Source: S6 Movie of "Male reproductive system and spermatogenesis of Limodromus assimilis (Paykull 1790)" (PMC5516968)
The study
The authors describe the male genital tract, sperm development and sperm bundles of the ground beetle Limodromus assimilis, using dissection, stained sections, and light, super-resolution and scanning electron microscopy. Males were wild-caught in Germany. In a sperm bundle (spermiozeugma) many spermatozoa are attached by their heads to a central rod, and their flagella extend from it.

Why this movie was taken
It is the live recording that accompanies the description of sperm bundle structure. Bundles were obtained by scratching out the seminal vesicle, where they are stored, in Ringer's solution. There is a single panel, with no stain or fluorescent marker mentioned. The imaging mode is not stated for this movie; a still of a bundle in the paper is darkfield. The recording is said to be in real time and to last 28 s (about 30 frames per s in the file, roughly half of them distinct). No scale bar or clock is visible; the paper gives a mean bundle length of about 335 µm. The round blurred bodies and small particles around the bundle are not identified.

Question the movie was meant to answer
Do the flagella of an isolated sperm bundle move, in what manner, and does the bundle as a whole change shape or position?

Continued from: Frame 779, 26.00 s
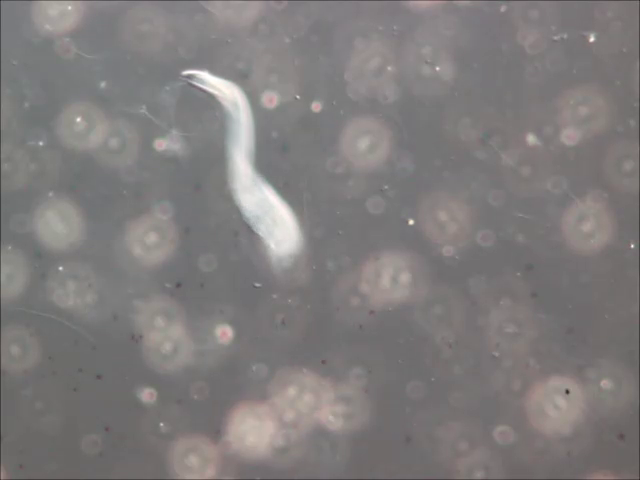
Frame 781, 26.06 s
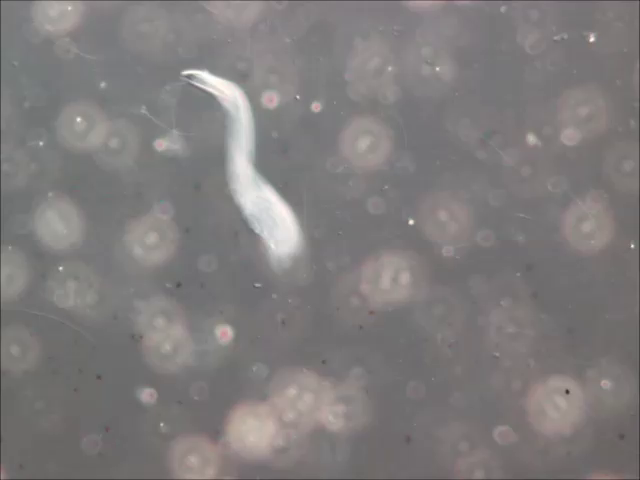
The spermiozeugma does not visibly swim or bend over this 0.06 s, as expected for a team moving at 3 to 5 µm/s, which would cover only about 0.2 to 0.3 µm. All three bends and the blunt rear hold their places, and the fork at the tapered end keeps both its gap and its arm lengths, so its recent change was gradual and not one phase of a fast stroke.

This again argues against a large, fast beat shared by the whole sheaf, with one limit: a beat completing a full cycle in about this interval, near 15 per second, would look still. A large beat of that kind would probably blur the outline, yet the tapered end stays sharp. The small ripples seen along one flank over longer times face the same limit, so their true frequency may be higher than it appears.

Fine lengthwise texture returns in the rear sheaf as detail refreshes across the whole field, so the smoothness I noted at 26.00 s was at least partly compression, not a change in the flagella.

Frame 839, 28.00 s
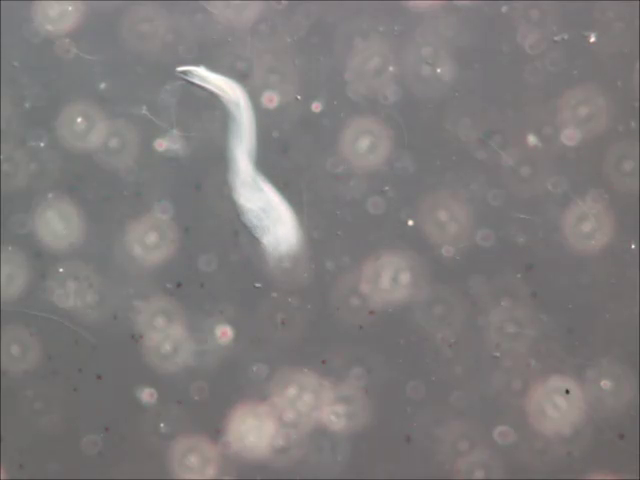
The spermiozeugma is still swimming at the end of the recording. Its tapered end gains about another 2% of the bundle's length in 1.9 s, about 3 to 4 µm/s for an average-sized bundle, and the fork moves forward with its arms at about the same separation. The first of the older bends now stays nearly in place in the fluid as the sheaf passes through, and the blurred rear is drawn in.

The waist of the sheaf, where its front part crosses the rear part, therefore shifts rearward along the team while its narrowest width stays the same. The twist is travelling backward along the sheaf, as a helical wave or slow collective wave would require; it is not simply rolling edge-on. Small irregular ripples continue on the broadened rear flank.

Over 28 s, the isolated team advanced by nearly 30% of its length and slowly renewed its curvature, without a large shared beat. Its flagella are therefore active without female secretions: many small bends, out of step with one another, probably pool into slow propulsion of the whole team.

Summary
A spermiozeugma couples many sperm through a shared rod, so thrust from individual flagella must move the whole team. In insect sperm generally, dynein-driven axonemal bending supplies that thrust. Here the isolated team advanced continuously, tapered and probably head end first, by nearly 30% of its length in 28 s (3 to 4 µm/s if average-sized), while neighbouring particles stayed put. Throughout, one flank of the sheaf rippled in small, irregular patches, as did the splayed free ends while in focus; the opposite flank stayed nearly still. From 0 to 14 s, the first bend travelled forward at more than half the swimming speed and the second moved less, so curvature slipped back along the sheaf only slowly while the fan drew in and narrowed. From about 6 s, the leading end leaned progressively sideways and left the focal plane; its lean reached about 20 degrees at 14 s and 60 at 28 s, forming a third bend. Curvature thus arose at the front and shifted rearward, in three dimensions, as in a slow collective wave or a turning helix. The focus was changed between about 14 and 19 s, which sharpened the leading end and hid the rear tips.

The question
The movie answers most of it. The flagella move: ripples of roughly half a micrometre on one flank change within a few tenths of a second in continuous stretches such as 6.1 to 7.9 s and 22.1 to 23.1 s, and patches more than about 20 µm apart are not in step. There is no large stroke shared by the whole sheaf. The bundle clearly changes position and shape: its tapered end advances between 0, 9.96, 14.03, 22.05 and 28.00 s, and a front bend builds from about 6 s onward. The beat of a single flagellum, its true frequency and its wave direction are not answered, because the roughly 15 distinct frames per second may miss faster beating. Nor can the frames distinguish a flat wave from helical rotation, though the changing depth of the leading end favours a helix.

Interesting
1. Only one flank of the sheaf ripples visibly, while the other is nearly still. The flagella may lie loose on one side and be bound on the other, or those on the still side may beat toward and away from the viewer. The difference is sure, its cause a guess. High-speed imaging of sparsely labelled flagella, from two sides, would test it; blocking dynein or depleting ATP should stop the ripples and the advance together.

2. The leading end shows two strands at the start, which blur as it leaves focus and reappear from about 16 s as a fork whose gap lengthens while its arms keep their separation. They may be margins of a rolling, flattened sheaf, or part of the rod and head region. The structure is probably real, its identity unknown. Live DNA staining with through-focus imaging would locate the heads, and electron microscopy of the same bundle could show the rod.

3. The bends move forward with the team at first, but slip back along it faster later, when the front turns. This could be a helix turning with slip, or a slow wave summed from many small beats. The slippage is fairly sure, the mechanism uncertain. Three-dimensional imaging in media of different viscosity would separate these.

